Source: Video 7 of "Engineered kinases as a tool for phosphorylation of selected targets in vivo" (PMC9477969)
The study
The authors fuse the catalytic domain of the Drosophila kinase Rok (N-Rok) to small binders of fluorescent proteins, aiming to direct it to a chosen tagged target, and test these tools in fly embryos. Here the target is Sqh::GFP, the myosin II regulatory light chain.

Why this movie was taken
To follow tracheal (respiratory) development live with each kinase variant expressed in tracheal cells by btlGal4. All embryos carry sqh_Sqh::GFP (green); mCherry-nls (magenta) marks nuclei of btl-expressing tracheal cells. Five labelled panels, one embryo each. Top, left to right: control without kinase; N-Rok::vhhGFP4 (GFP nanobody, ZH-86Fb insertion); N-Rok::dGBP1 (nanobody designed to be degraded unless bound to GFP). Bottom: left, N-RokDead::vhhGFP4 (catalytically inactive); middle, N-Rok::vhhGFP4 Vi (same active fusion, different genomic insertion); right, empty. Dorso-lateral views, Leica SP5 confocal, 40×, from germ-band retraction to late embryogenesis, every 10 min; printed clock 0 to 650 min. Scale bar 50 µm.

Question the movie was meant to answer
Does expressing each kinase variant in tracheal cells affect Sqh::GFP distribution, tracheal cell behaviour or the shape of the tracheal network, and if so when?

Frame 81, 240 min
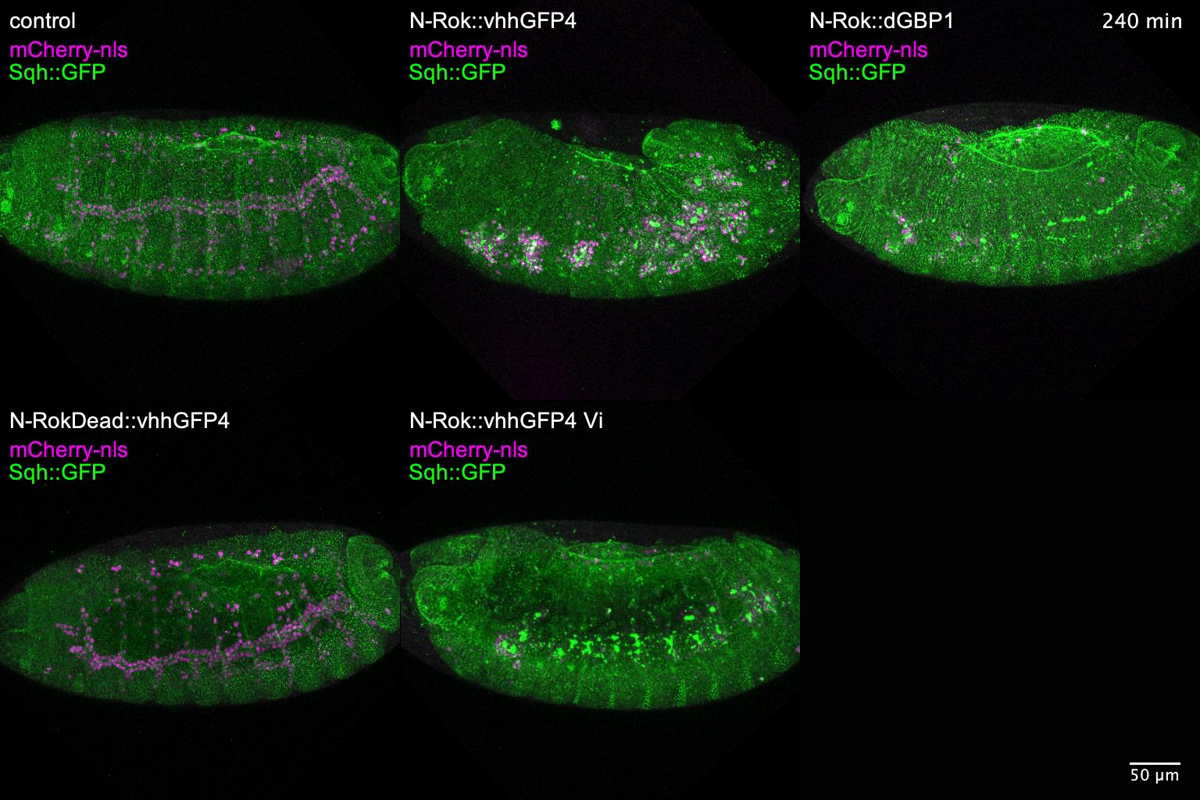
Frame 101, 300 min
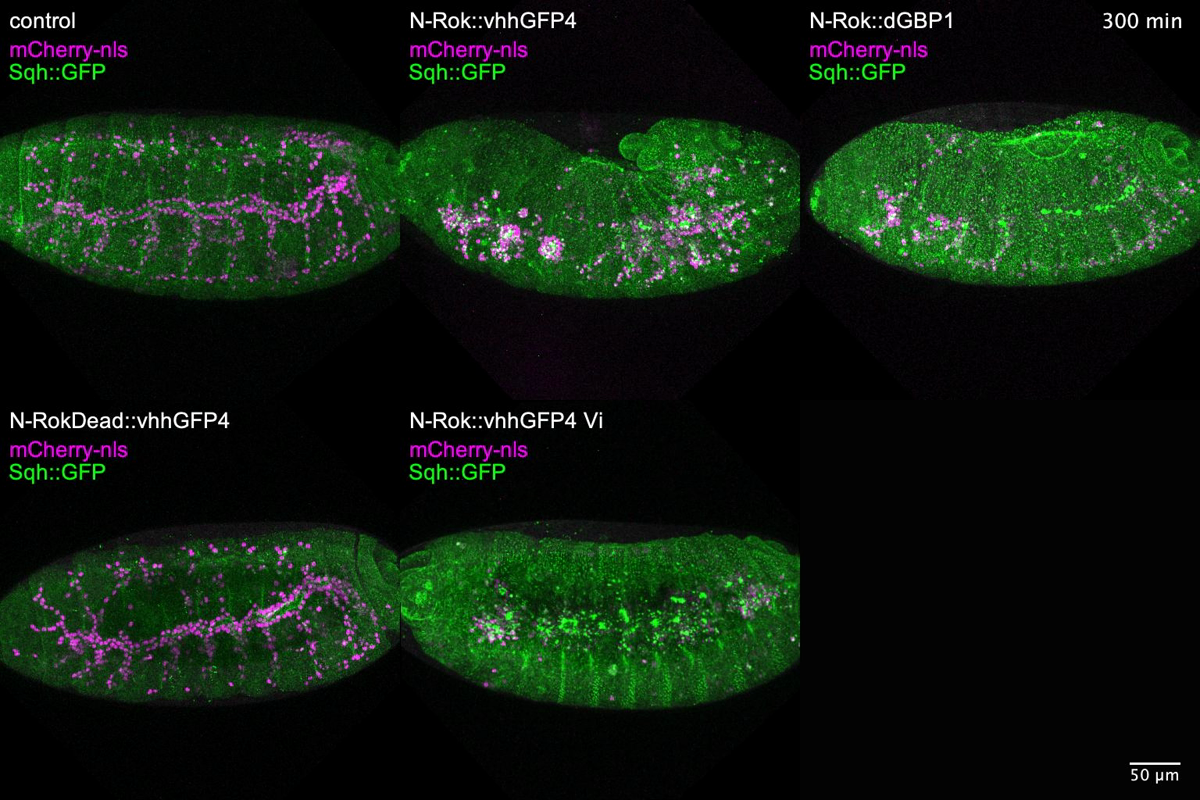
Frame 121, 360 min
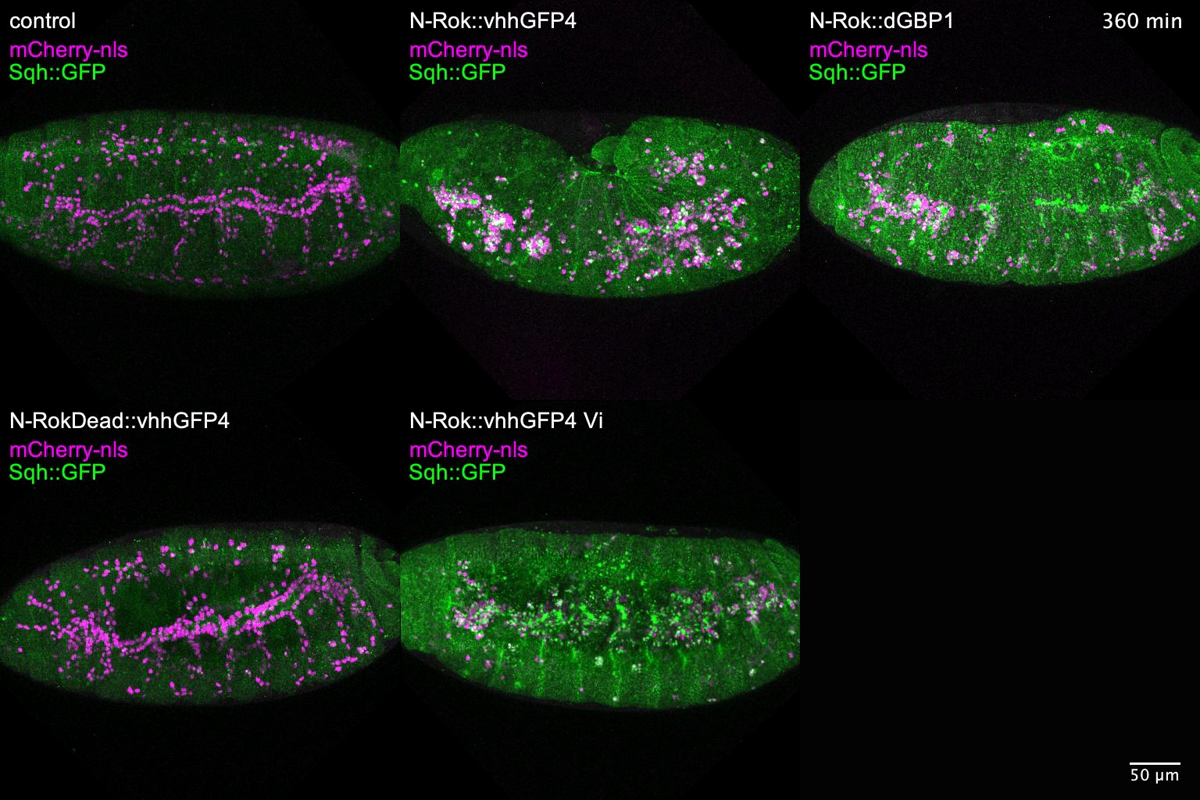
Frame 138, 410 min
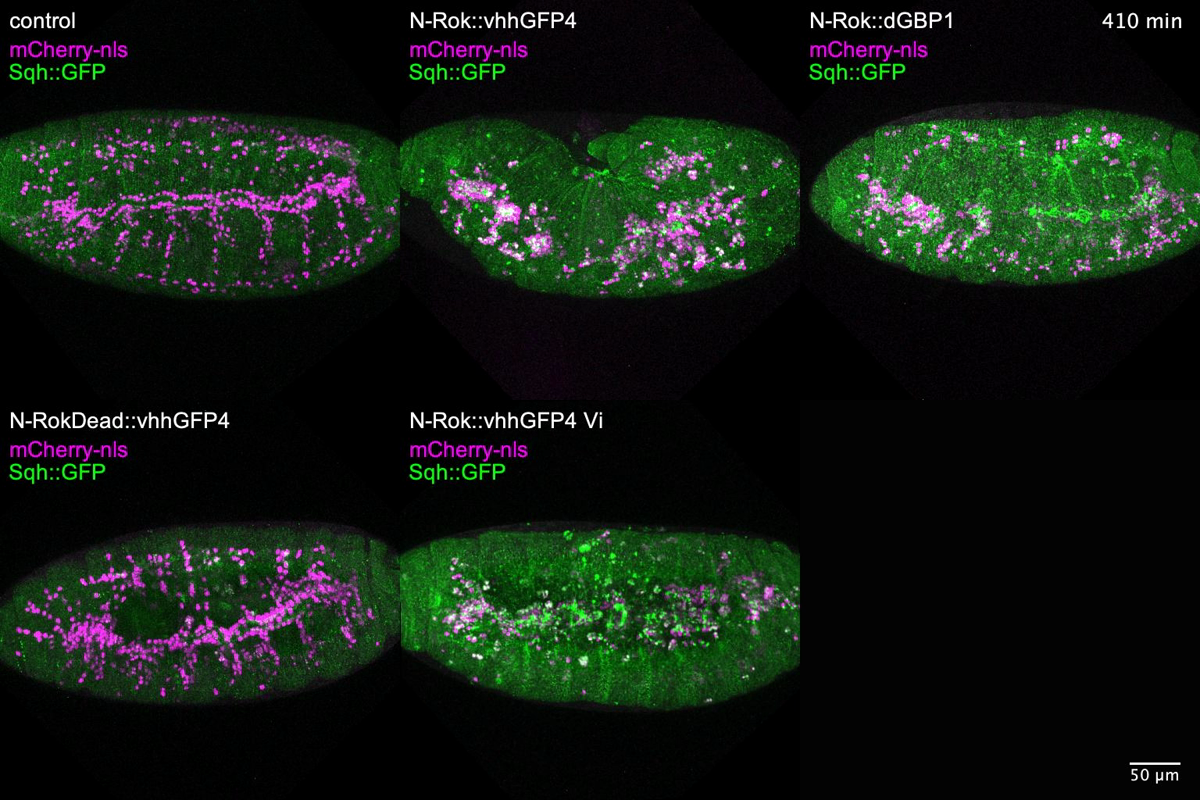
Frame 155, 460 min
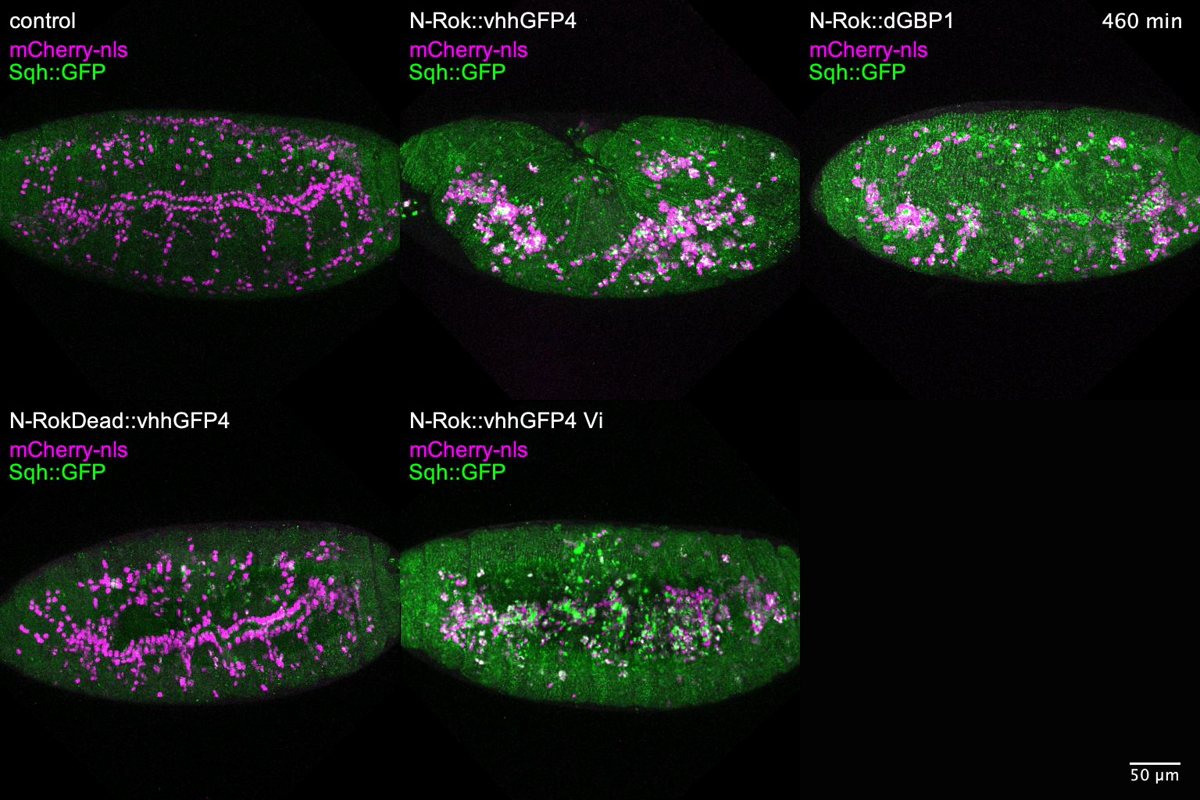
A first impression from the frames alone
The kinase defect is regional: anterior tracheal cells mass together while posterior cells make a partial tube. Frames: in dGBP1 the posterior foci merge into an almost continuous Sqh::GFP line flanked by nuclei, while anterior foci stay apart and their cells end as a stable mass. In N-Rok::vhhGFP4 the anterior clusters also compact into rosettes while posterior cells splay into strings, although its folded body confounds this. Inference: metameres may differ in kinase level, target stability of the binder, time of expression or mechanical resistance, and posterior clusters may pass fusion before myosin exceeds a threshold. The anterior nuclei also brighten first in dGBP1, fitting higher or earlier driver activity there.

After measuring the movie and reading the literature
Front airway clusters separate, rear ones join, once
In one of three fly embryos with over-activated myosin in their airways, the front clusters stayed apart while the rear ones joined into a strand; the pattern is real in that embryo but did not repeat fully in the other two, and its cause is untested.

The cause of this pattern is untested: no movie here measures kinase by segment, changes its timing or blocks the movements of the embryo, and each genotype is one embryo. The full pattern is seen in one of three active-kinase embryos.

In that embryo (dGBP1) the observation holds. At 80 min nine myosin foci form an evenly spaced row. By 300 min the front four gaps are 26-47 px with no bridging signal (-8 to 1), while the rear gaps are 14-33 px with clear bridging (20 to 54). The rear foci become bars and the front ones stay round. A gap in the trunk nuclei persists to 630 min. Dim rear nuclei exaggerate the contrast before about 400 min.

N-Rok::vhhGFP4 repeats only the break behind its first three clusters; its rear is a disorganised mass in a folded body. Vi is against: its front is a continuous band and its break is near mid-body. Control and inactive-kinase trunks show no such break.

The proposed cause, more or earlier kinase in front, is not supported. Foci occupy the row by 40-80 min, the front foci are the dimmer ones, and nuclei brighten front-first in only two of five embryos. The authors attribute such brightness differences to depth and angle.

I tested a mechanical alternative, that normal forward movement pulls front clusters apart. Tissue does move forward more in front than behind, strongly in control and inactive-kinase embryos and weakly in dGBP1. But the support is thin. Across eight neighbouring pairs in dGBP1, wider gaps bridge less at 300 min (rho -0.71, p=0.048), not significantly at 240 min; gap widening does not predict bridging significantly; Vi gives no significant relation. One pair never widened and still failed to bridge; another widened and bridged. The steepest measured flow lies one segment in front of the break. Separation may also follow failed joining rather than cause it. I therefore rank ordinary variation in where a weakened trunk breaks first, and stretch second.

The paper reports fragmentation and a range of severity but no front-rear pattern. Its fixed dGBP1 embryo shows clumps, a break and joined bars together, with the axis unlabelled. Its dorsal-branch figures do not bear on the trunk. Forward elongation of epidermis and trachea, and trunk-epidermis coupling, are published. What remains new is a measured description of one embryo. Scoring break position by segment in the authors' 16 live dGBP1 embryos would show whether it is more than chance.

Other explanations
Higher or earlier kinase in front (the first reader), about 8%. Against: foci lie along the whole row by 40-80 min, long before mCherry is visible. Front foci are dimmer in dGBP1 (77, 88, 96, 87 for F1-F4 versus 108, 124, 130, 118 for F5-F8 at 80 min), although depth also affects this. mCherry is front-first in only 2 of 5 embryos, and the authors attribute its brightness differences to depth and embryo angle. Kinase amount is unmeasured.

Rear clusters fuse before myosin passes a threshold, about 5%. Against: strong rear foci exist at 80 min, before most bridging. For: F6-F7 is already partly bridged then.

Segment identity (Hox), about 10%. Regional trunk differences are published; untested here.

Tilt or depth hiding an equal rear defect, about 2% for the main contrast: it affects brightness but would not turn round foci into bars or open a 42-59 px gap. It does exaggerate the contrast before about 400 min, when rear nuclei are dim.

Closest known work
Nearest: PMC9477969 (source, opened). Same embryos, same fragmentation, same morphology in Fig. 5a. Left as new: only the front-rear description with numbers in one embryo.
PMC13260368 (passages read): normal forward elongation of epidermis and trachea at head involution, trunk-epidermis coupling; no over-active myosin.
PMC4304712 (passages read): Hox-dependent regional trunk differences; no myosin.
PMC12135000 (passages read): light-controlled version of the kinase in engrailed epidermis; no tracheal hit.
PMC1552057 (searched; no tracheal passage).
PMC5028017 (abstract only): disconnected trunk lumens in gyc76C mutants; different cause.

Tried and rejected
My earlier claim that the break lies at the steepest stretch: withdrawn. The steepest flow is one segment further forward in dGBP1, its row overlapped the trunk, and the repeat with rows further away gives a shallow gradient. My earlier rear bridging values at 240 min depended on hand-set centres.
mCherry onset as a driver-timing proxy: inconsistent across embryos and confounded by depth.
Wide-band nuclear gap: connectives fill the band and hide known gaps; replaced by a narrow band.
vhhGFP4 focus 4 and 5 tracks merged from 150 min. Vi F2-F3 tracks closed to 11 px and may have jumped; Vi correlations are therefore weak evidence either way.
Repeated frames are only the threefold repeats of each time point.

